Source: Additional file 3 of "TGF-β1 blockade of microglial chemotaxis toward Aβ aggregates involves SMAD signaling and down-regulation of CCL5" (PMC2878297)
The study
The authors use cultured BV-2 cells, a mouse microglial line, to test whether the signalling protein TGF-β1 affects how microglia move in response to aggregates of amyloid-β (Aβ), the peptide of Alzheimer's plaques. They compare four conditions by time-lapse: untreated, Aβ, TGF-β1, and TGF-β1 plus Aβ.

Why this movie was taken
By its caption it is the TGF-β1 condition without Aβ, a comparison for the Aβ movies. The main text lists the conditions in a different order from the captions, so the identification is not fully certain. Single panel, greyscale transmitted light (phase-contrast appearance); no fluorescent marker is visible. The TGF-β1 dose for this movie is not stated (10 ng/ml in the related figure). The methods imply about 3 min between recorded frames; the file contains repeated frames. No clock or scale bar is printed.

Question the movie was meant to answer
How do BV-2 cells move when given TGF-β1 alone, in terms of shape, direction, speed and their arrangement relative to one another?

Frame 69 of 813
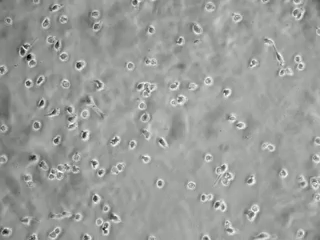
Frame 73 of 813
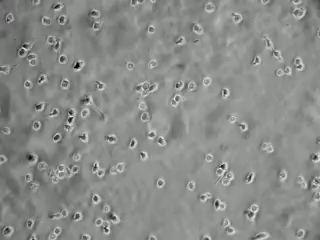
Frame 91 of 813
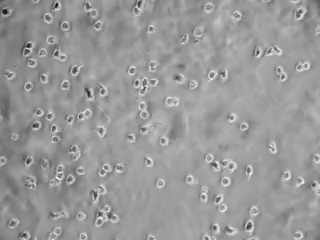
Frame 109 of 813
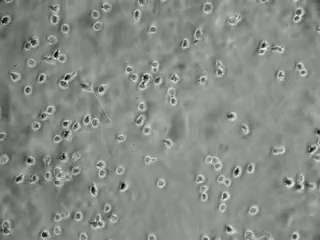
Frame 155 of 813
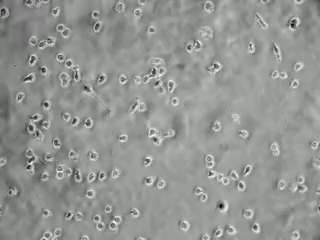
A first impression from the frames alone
A long-held trailing process becomes the anchor the cell body jumps to. Seen: the cell holds a straight strand to a nearly fixed foot through frames 109, 116, 139, 155, 163 and 167. By 186 strand and old body are gone and a granular body lies near the foot. The notes place the crossing within one recorded interval. Established: a tail under tension usually retracts when rear adhesions fail. Here the weaker attachment seems to have been under the body, so the tail end became the destination. Inference: stored tension could reverse polarity without a new protrusion.

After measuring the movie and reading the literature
Tethered microglial cell snaps back to its tail
One cultured microglia-like cell, of eleven whose tail endings were followed, kept a long thin tail, lost its front, and then within one recorded interval its body moved about two cell widths back to the tail end, where it sat round and still instead of walking off in the new direction.

A crawling cell usually loses its tail: rear adhesions fail and the tail snaps into the body (established knowledge). One BV-2 cell here did the opposite. It is 1 of 11 tail endings followed by eye. The mechanism is untested: there is no force, adhesion or myosin marker, and no faster imaging.

The cell left a straight strand to a foot. Body-to-foot distance peaked at 40.5 px at frames 109-121. Then the front was lost and the body rounded and backed toward the foot, with some fluctuation, to 24.4 px at 179. In the next recorded image, 183, the body lay 20.9 px away beside the foot, stretched along the strand axis; by 185 it was rounding there. Among 5,059 linked steps the median was 1.4 px and the 99th percentile 8.1 px, though this linking under-counts long steps. Neighbours persisted and the old site was empty, so cell replacement is unlikely. Repeated frames and drift do not explain it.

Three results go against the first reader. The foot was not fixed: it slipped about 10 px between 109 and 139, then held. A bright fan is present at the foot before the jump, so 'no new protrusion' is not supported. Its apparent growth (0.1 to 7.6 grey levels) is uncertain, because the box was fixed while the foot moved into it and contrast changed. And the cell did not move off in the new direction: it stayed a round ring within about 5 px of the foot until about 233, when another cell touched it. Reversed polarity is therefore not shown. Tension is inferred; about 3 min between images cannot separate recoil from contraction. Rounding for division or death may have been the trigger.

Nine endings went the usual way: three in this movie (31-37, 39-43, 177-183), three in the control (151-155, 251-255, 265-267) and three in TGF-β1 plus Aβ (17-25, 97-123, 129-135). One control cell shifted partly toward a spread tail end (11-15). This is not a census, and S2 was not searched by eye. Nothing ties the event to TGF-β1.

The paper mentions only forward extensions with a long tail, plus tracks and speeds. The nearest opened work shows rounding after partial adhesion loss, with tips that slip or hold (PMC10165398); travel onto the tail tip is what remains. I rate it a real, single, modest new case of known adhesion mechanics.

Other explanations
1) A different cell landed on the foot while the tethered one left: about 3%. Against: neighbours are accounted for, the old site is empty, the body is stretched on the strand axis at 183.
2) Active repolarisation, the foot becoming a true new front: about 15%. For: fan at the foot, slow backward creep before the jump. Against: no onward migration; a rounded static cell.
3) Rounding for mitosis or death as the main driver, collapsing by chance onto the firmest anchor: about 12% as the driver (as a mere trigger it is compatible with the main account). For: static granular ring from 185 to about 231; in S1 a tailed cell lost its tail at 151-155, rounded in place and became lobed at 187-199. Against: no clear division or fragmentation before contact. No marker tests it.
4) Drift, splice or focus artefact as the cause of the jump: under 1%; neighbours do not shift at 179-183. Focus may however affect the fan brightness.

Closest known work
Nearest opened: PMC10165398 (keyword passages). HeLa cells round by actomyosin after partial loss of adhesion and leave retraction fibres; tips hold in mitosis and slip in enzyme-detached cells. Same: rounding after adhesion loss, tips that slip or hold. Left as new: in one BV-2 cell the body travelled two cell widths onto its own tail tip.
Abstract or opening only, not opened: PMC7153896 (microlane cells depolarise at one end, then move to the other; confined, and migration continues). PMC5863766 (migration started by rear retraction). PMC11790904 (neuron process tension triggers soma translocation toward the leading process). PMC6863396 (membrane tension controls rear retraction; here the rear stayed).
Seven searches of an open subset found no BV-2 or microglial report; that is weak evidence of absence.

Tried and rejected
An automatic thin-strand detector at two settings missed the known strand in this movie, so its counts were discarded. Automatic body tracking was captured by a neighbour and replaced by hand-read positions and a kymograph. A full count of tail fates in all four movies was not achieved. A TGF-β1 effect cannot be tested with one event. The claim of a newly grown fan was weakened because the measuring box was fixed while the foot slid.

